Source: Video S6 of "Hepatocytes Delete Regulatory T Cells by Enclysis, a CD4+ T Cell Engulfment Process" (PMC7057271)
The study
The authors co-culture human lymphocytes with primary hepatocytes or liver cancer cell lines and image how the two cell types interact, and what becomes of the lymphocytes.

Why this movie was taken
It is a confocal time-lapse following a T cell and a hepatic cell. The hepatic cells are hepatoma cells (probably the Huh-7-CD81-GFP line in the methods) expressing CD81-GFP (green, marks the cell membrane) and labelled with the CellTracker dye CMTPX (red). CD4+ T cells are blue (probably the CellTracker dye BMQC). No drug treatment is mentioned. The large panel is one optical section seen from above; the strips at the top and right are side views through the stack. The thin red and green lines mark where the side views are cut, and the thick blue line in the strips marks the height of the main section. White and yellow arrows were added by the authors. Scale bar 10 µm. No clock is visible in the supplied frames, and the frame interval is not given.

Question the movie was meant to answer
Where is the T cell relative to the hepatic cell membrane over time, and does its position change?

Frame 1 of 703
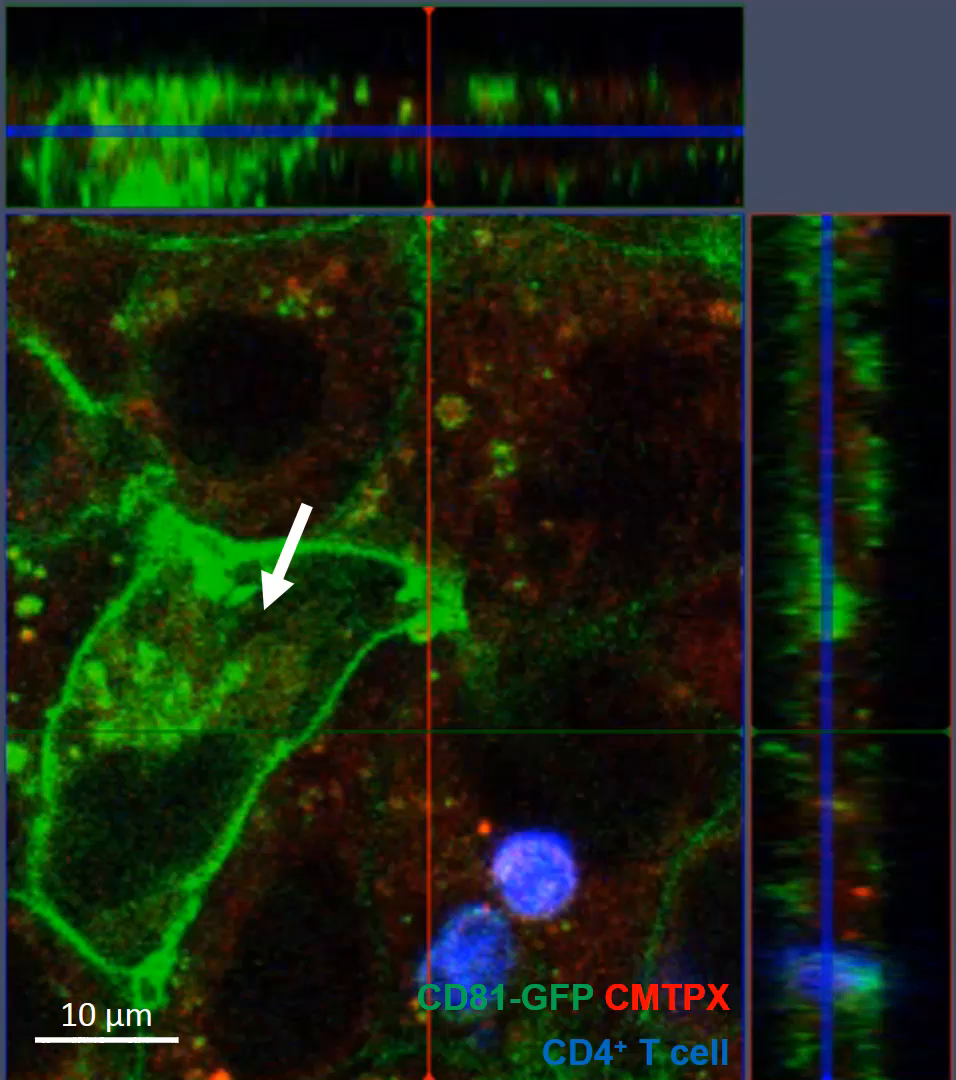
This is a sheet of hepatoma cells sharing its space with CD4+ T cells, and the question is whether a T cell stays outside the hepatic membrane or ends up enclosed by it. CD81 is a tetraspanin of the plasma membrane, so CD81-GFP traces each hepatic cell's border, along with some internal membrane, while CMTPX fills the cytoplasm and leaves nuclei dark. In the liver, T cells routinely touch hepatocytes, using adhesion molecules such as integrins and ICAM-1. A T cell could crawl over the hepatic cells, squeeze between them, or be taken into one, and only depth views can separate these.

The hepatoma cells are spread and tightly joined. One expresses far more CD81-GFP than its neighbours, with a continuous outline, dense membrane at its corners and a cluster of internal signal beside the nucleus, probably secretory or endosomal compartments. The arrow points into this cell, where this section shows no T cell. Two T cells, about 6 µm across, lie outside it among weakly labelled neighbours, one round and one oval. The side view cuts the oval one, which spans much of the monolayer's depth rather than resting on top. GFP overlaps its upper part, suggesting close hepatic membrane, but neighbouring borders are too faint to tell between-cell from inside-cell positions.

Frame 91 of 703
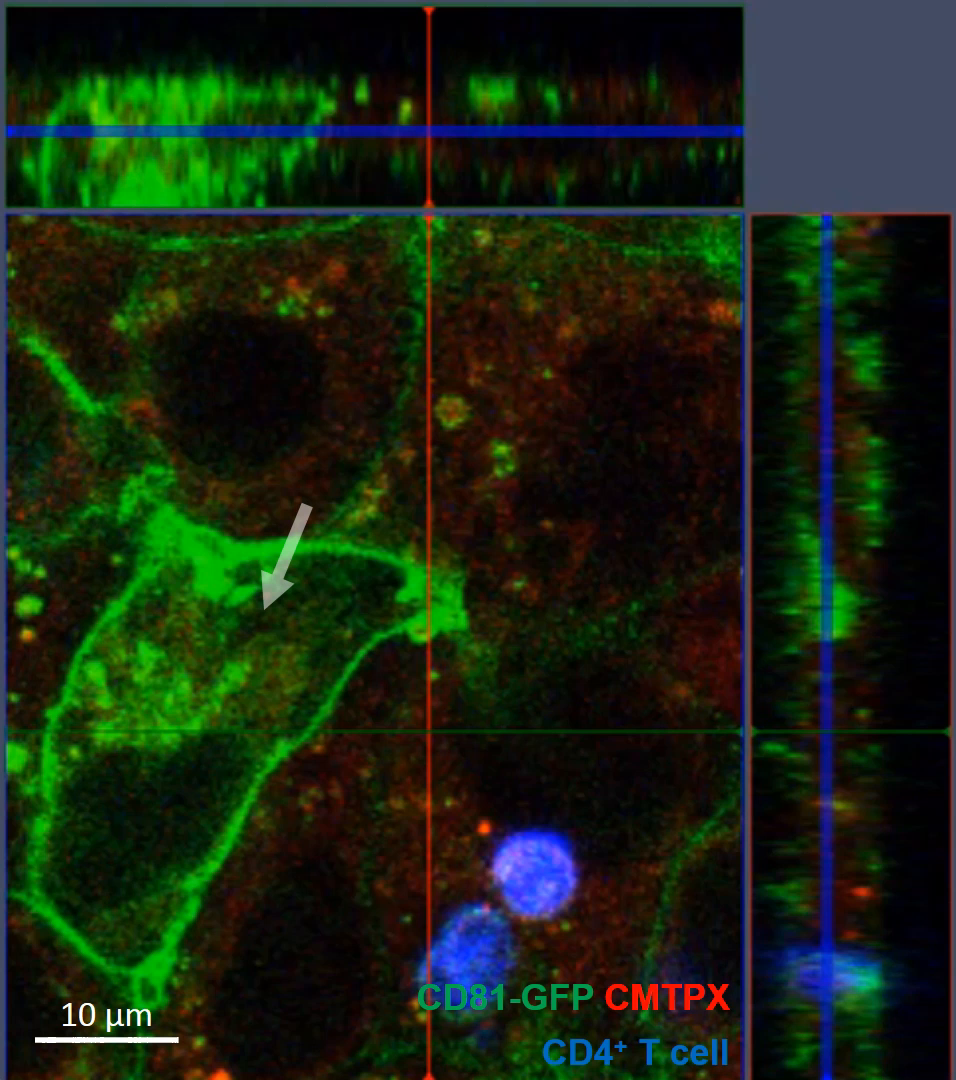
The cells show no change over this interval, and this probably says nothing about how still they are. Both T cells, the CD81-GFP border of the bright hepatoma cell and even the small CD81-positive vesicles in its neighbours keep exactly the same positions. In living cells, endosomes of this kind usually shift between scans and crawling T cells change outline, so complete stillness down to the image grain suggests that one time point is being held while the authors' arrow fades.

The T cells therefore cannot be called arrested or firmly attached on this evidence. The biological position is as before: both lie outside the strongly labelled hepatoma cell, and no T cell is visible at the arrowed site in this section. That site is probably where the authors expect a T cell to matter later, or at another depth.

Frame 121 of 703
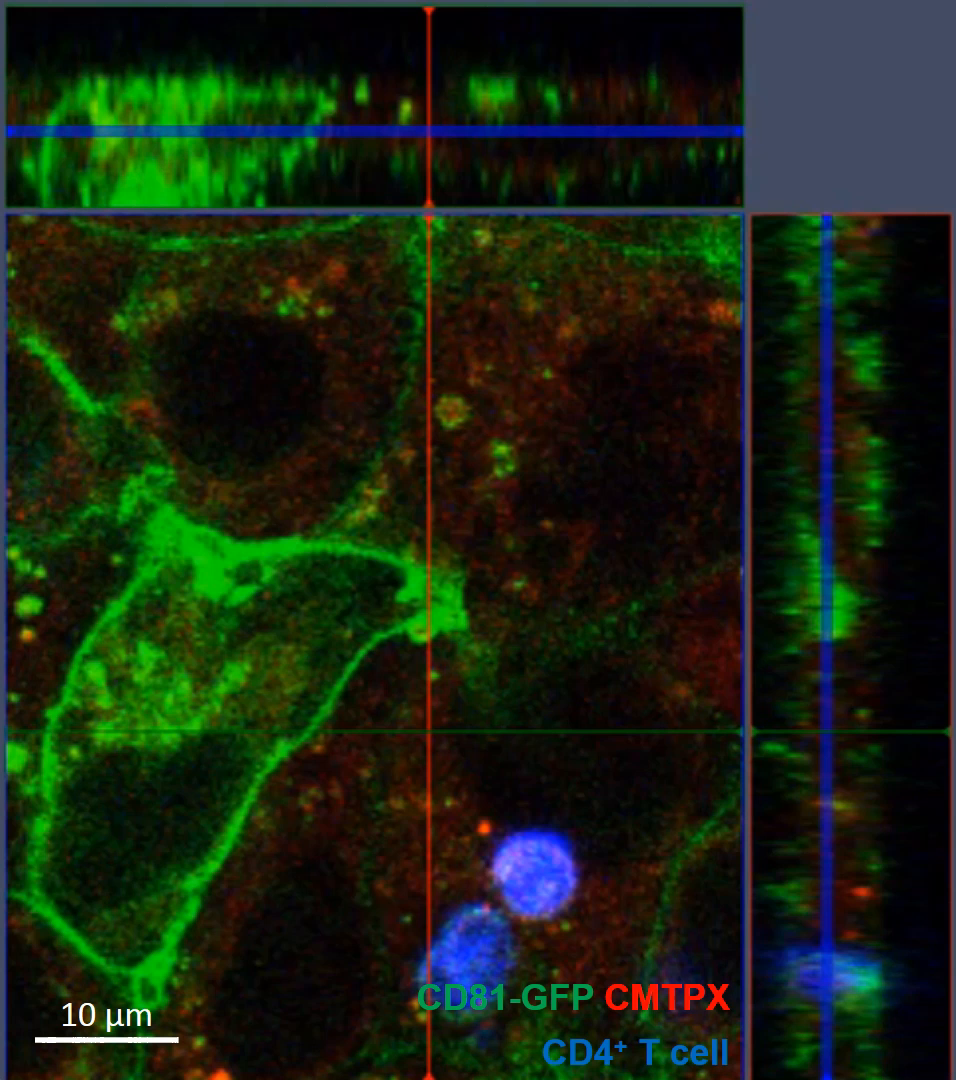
The cells again show no change, and the T cells, the CD81-GFP border and the hepatic vesicles match the earlier images in fine detail, so this is still most likely the same held time point and not evidence of arrested T cells.

With the authors' arrow now gone, the site it marked can be read directly. The strongly labelled hepatoma cell has no T-cell dye there in this section, only dim cytoplasm beneath its upper border. Next to it, the CD81-rich membrane at the corner encloses a few small dark gaps. These are probably folds or overlapping membrane where neighbouring cells meet, and they are far too small to hold a 6 µm T cell. Both visible T cells remain outside this cell, and their relation to the weakly labelled neighbours is still unresolved.

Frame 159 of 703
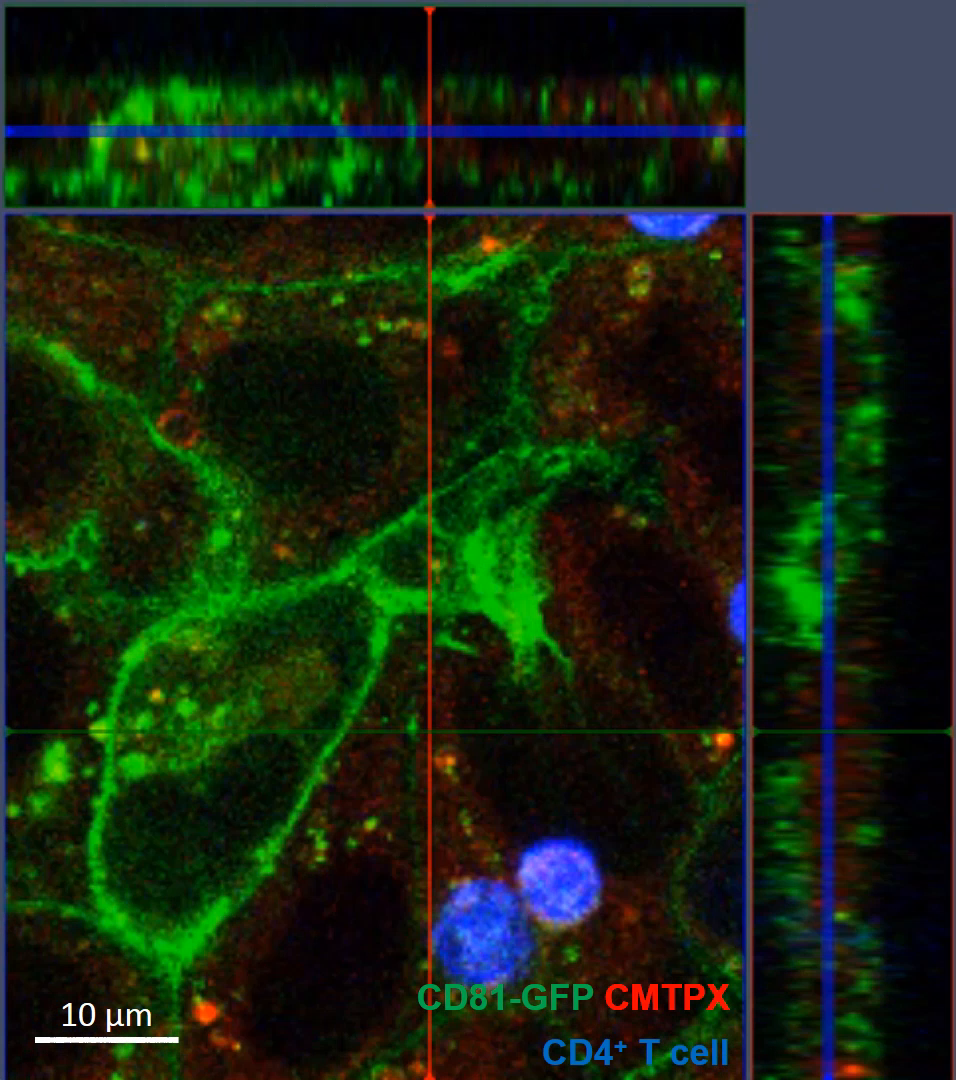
The bright hepatoma cell is remodelling its border, with no T cell inside it in this section. The CD81-rich corner opens into loops, then extends into a broad, fringed protrusion among its neighbours, while the upper border straightens. The internal vesicles rearrange, and beside them the nucleus becomes indented. The border changes look like actin-driven ruffling and spreading along cell contacts. The side cut shows much of the corner's membrane below the section, so the protrusion may be working between or beneath neighbours. The loops support folded membrane as the source of the earlier gaps, and the stepwise changes confirm that time points are held.

The two T cells stay beside each other in the same neighbourhood. The oval one rounds up and shifts toward its partner, so it is not rigidly fixed. Two more T cells appear at the field margins; the upper one could partly reflect drift of the sheet, but the other appears against that drift and probably crawled in or changed depth. The side view now misses the pair, leaving their enclosure unresolved.

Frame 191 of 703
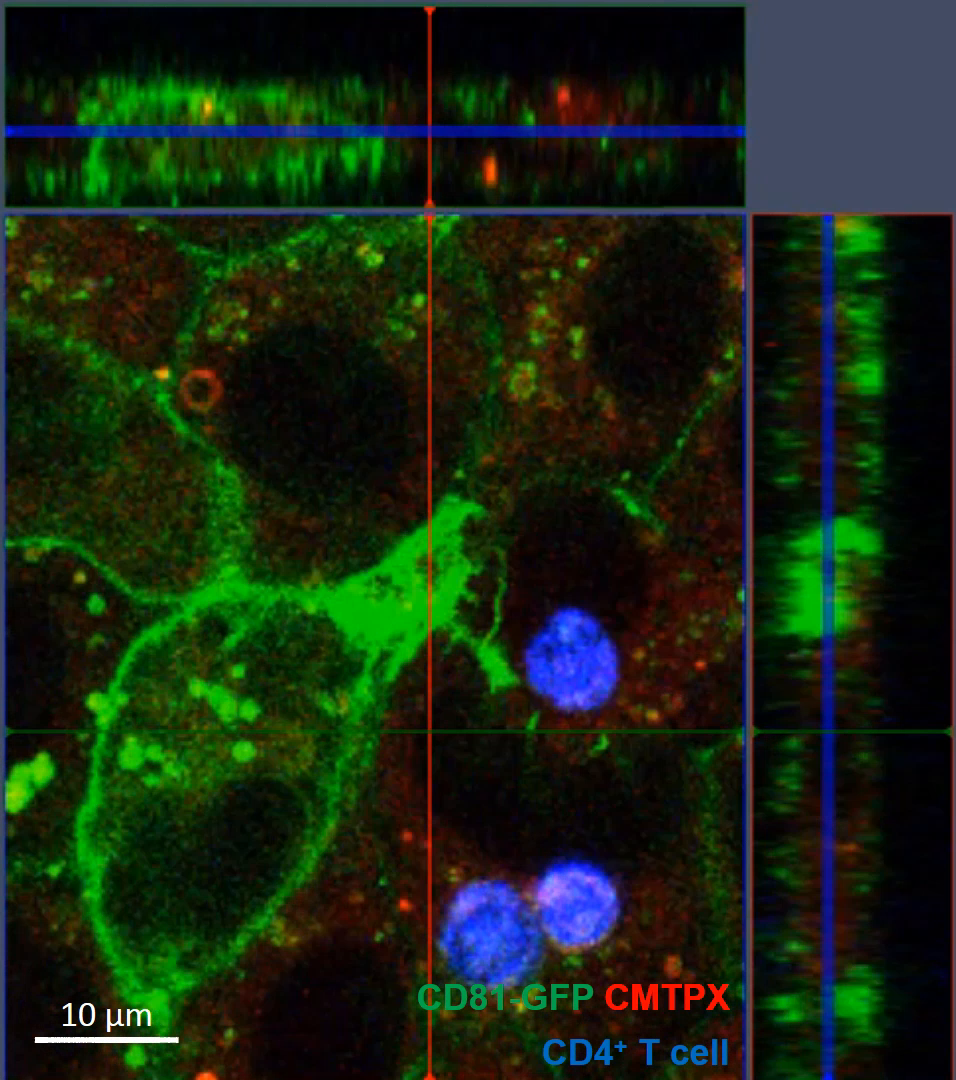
A CD4+ T cell is now travelling through the hepatic layer and has reached the flank of the bright hepatoma cell without entering it. One T cell waits at the field margin, then a T cell appears beside the CD81-rich protrusion, and in the next time point it has moved about 5 µm past the tip. If this is the margin cell, it covered some 14 µm in one step, which fits active crawling. Because the section lies mid-depth in the monolayer, the T cell is not simply gliding over the top. It overlaps the dark nuclear region of a neighbour, but neither side view cuts it, so it could lie between cells or inside one.

The protrusion meanwhile condenses from a loose fringe into a compact wedge. Its membrane now spans the section in depth, weakening my earlier idea that it worked mainly beneath neighbours. Thin CD81-positive strands near the T cell are probably retraction fibres or contact folds; a causal link to its passage is unproven. The lower pair stays together, while the upper-margin T cell has left view.

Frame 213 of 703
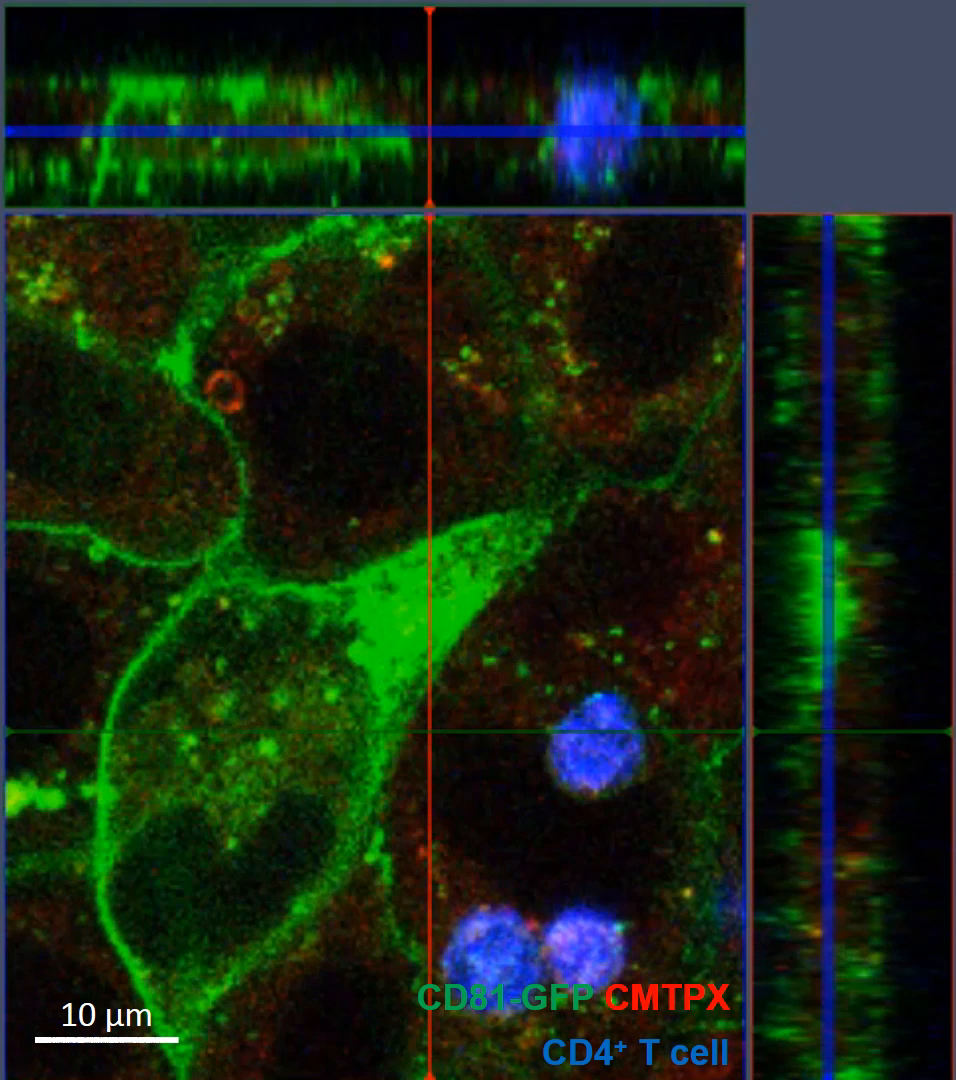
The travelling CD4+ T cell keeps moving away from the CD81-rich protrusion and is embedded in the hepatic layer, although its membrane compartment is still uncertain. It advances about 2 µm, then 4 µm, more than the surrounding cells shift, so it is still migrating. The side view now cuts through it: dye spans most of the monolayer's depth, even allowing for axial blur, so it is not resting on top. CD81-GFP patches flank it, but no continuous membrane encloses it. It now overlaps the edge of the next neighbour's dark nuclear region, near sparse CD81 fragments, so it may be slipping along a faint cell border. Its small trailing lobe could be a uropod.

The bright hepatoma cell loses its side strands, and its protrusion fills gaps and smooths into a longer wedge, consistent with retraction and spreading along contacts. Its internal vesicles disperse, and the indentation its nucleus already carried deepens into a clear notch, but no T cell is inside it in this section. The lower pair stays together despite small shifts.

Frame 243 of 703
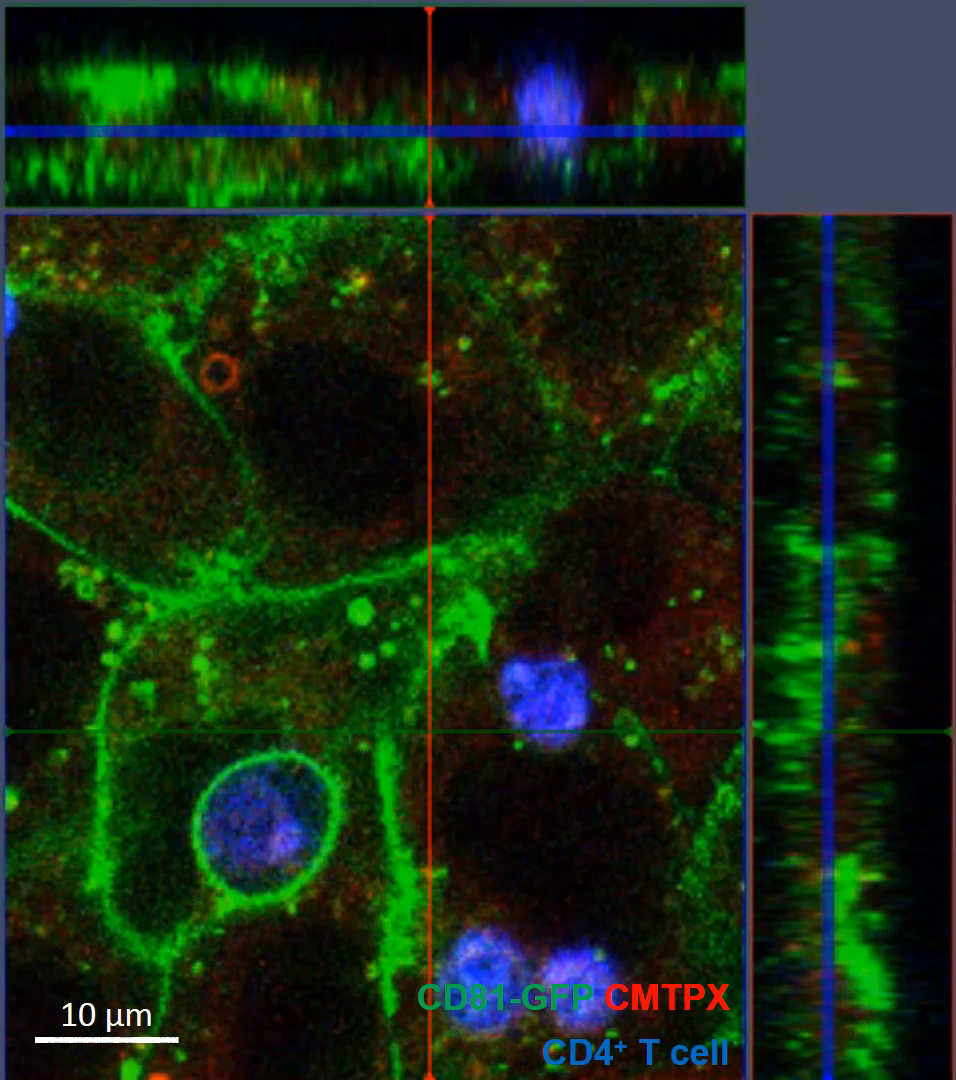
A CD4+ T cell now lies within the outline of the bright hepatoma cell, surrounded by a continuous CD81-GFP ring, the first clear sign of enclosure. Faint T-cell dye first appears in the nuclear notch beside clustered CD81 vesicles. At the next time point the ringed cell is in focus, and it then shifts about 4 µm deeper into the host. It probably entered this section from another depth, so the moment of uptake was not seen. The notch may be its imprint, but it formed several time points before any dye appeared here and held vesicles, so an ordinary hollow around the perinuclear compartments is equally possible.

The ring, about 10 µm across, suggests a roomy vacuole made from hepatic plasma membrane. It still touches the host's border, and neither side view cuts it, so a deep pocket open to the outside remains possible. The dimmer, uneven dye could reflect depth or early damage.

The CD81-rich wedge meanwhile collapses to a tuft and thin border, perhaps as the host reshapes. The travelling T cell turns back toward it, becoming lobed, but has no such ring; nor does the lower pair.

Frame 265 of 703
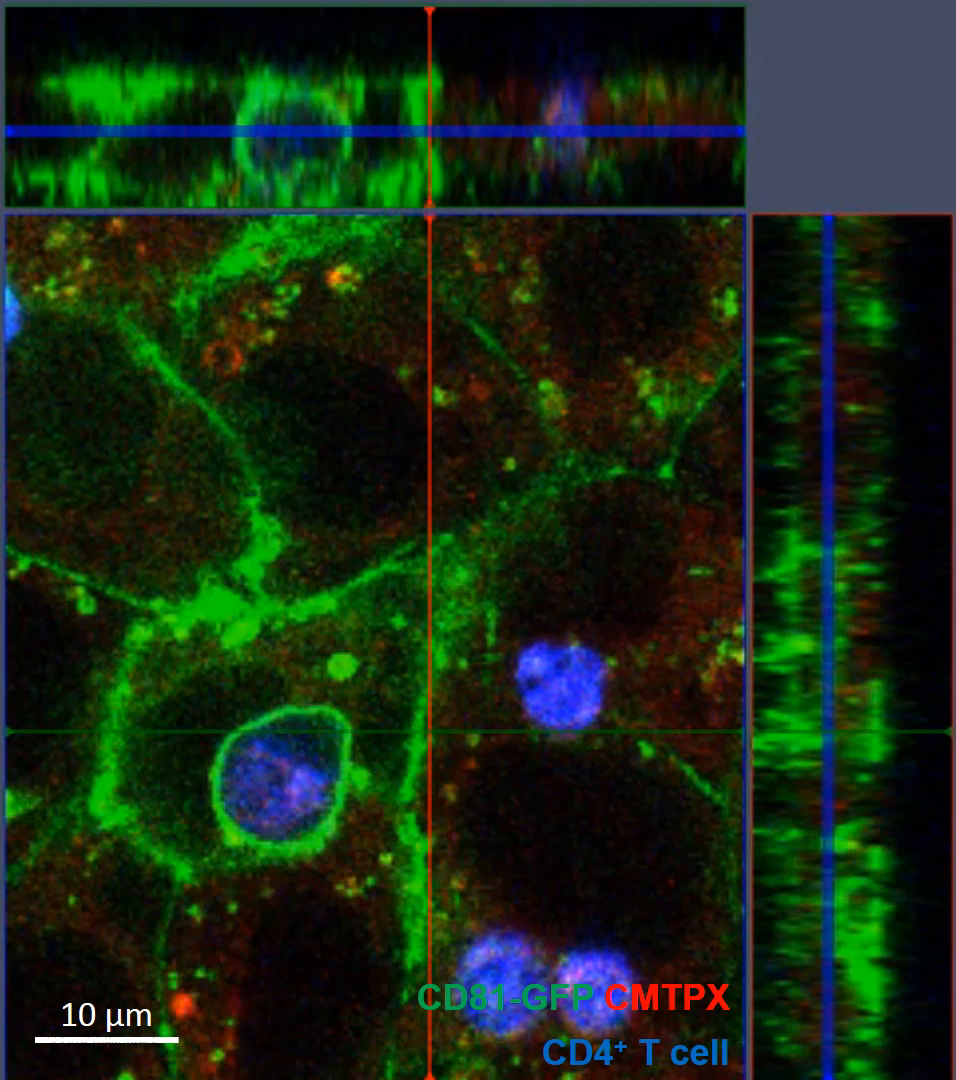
The enclosed CD4+ T cell now has host membrane around it in depth as well as in plan, which strengthens the case that the bright hepatoma cell has internalised it. The side view cuts the compartment for the first time: CD81-GFP forms side walls and arches above the T-cell dye, with fainter membrane below. The T cell is therefore not lying on top. Because the cut passes near the compartment's edge, and the ring still meets the host's border, a narrow opening elsewhere is not excluded.

In a single step the host's lower border draws in by several micrometres, and the compartment moves about 3 µm with it, becoming slightly smaller and more angular. This probably reflects cortical tension or fluid loss. The dark host nucleus curves around it, as hosts' nuclei do in other cell-in-cell structures. The T cell keeps its size and uneven dye, so degradation is not evident.

The travelling T cell rounds up after a short shift; neither it nor the lower pair gains such a ring.

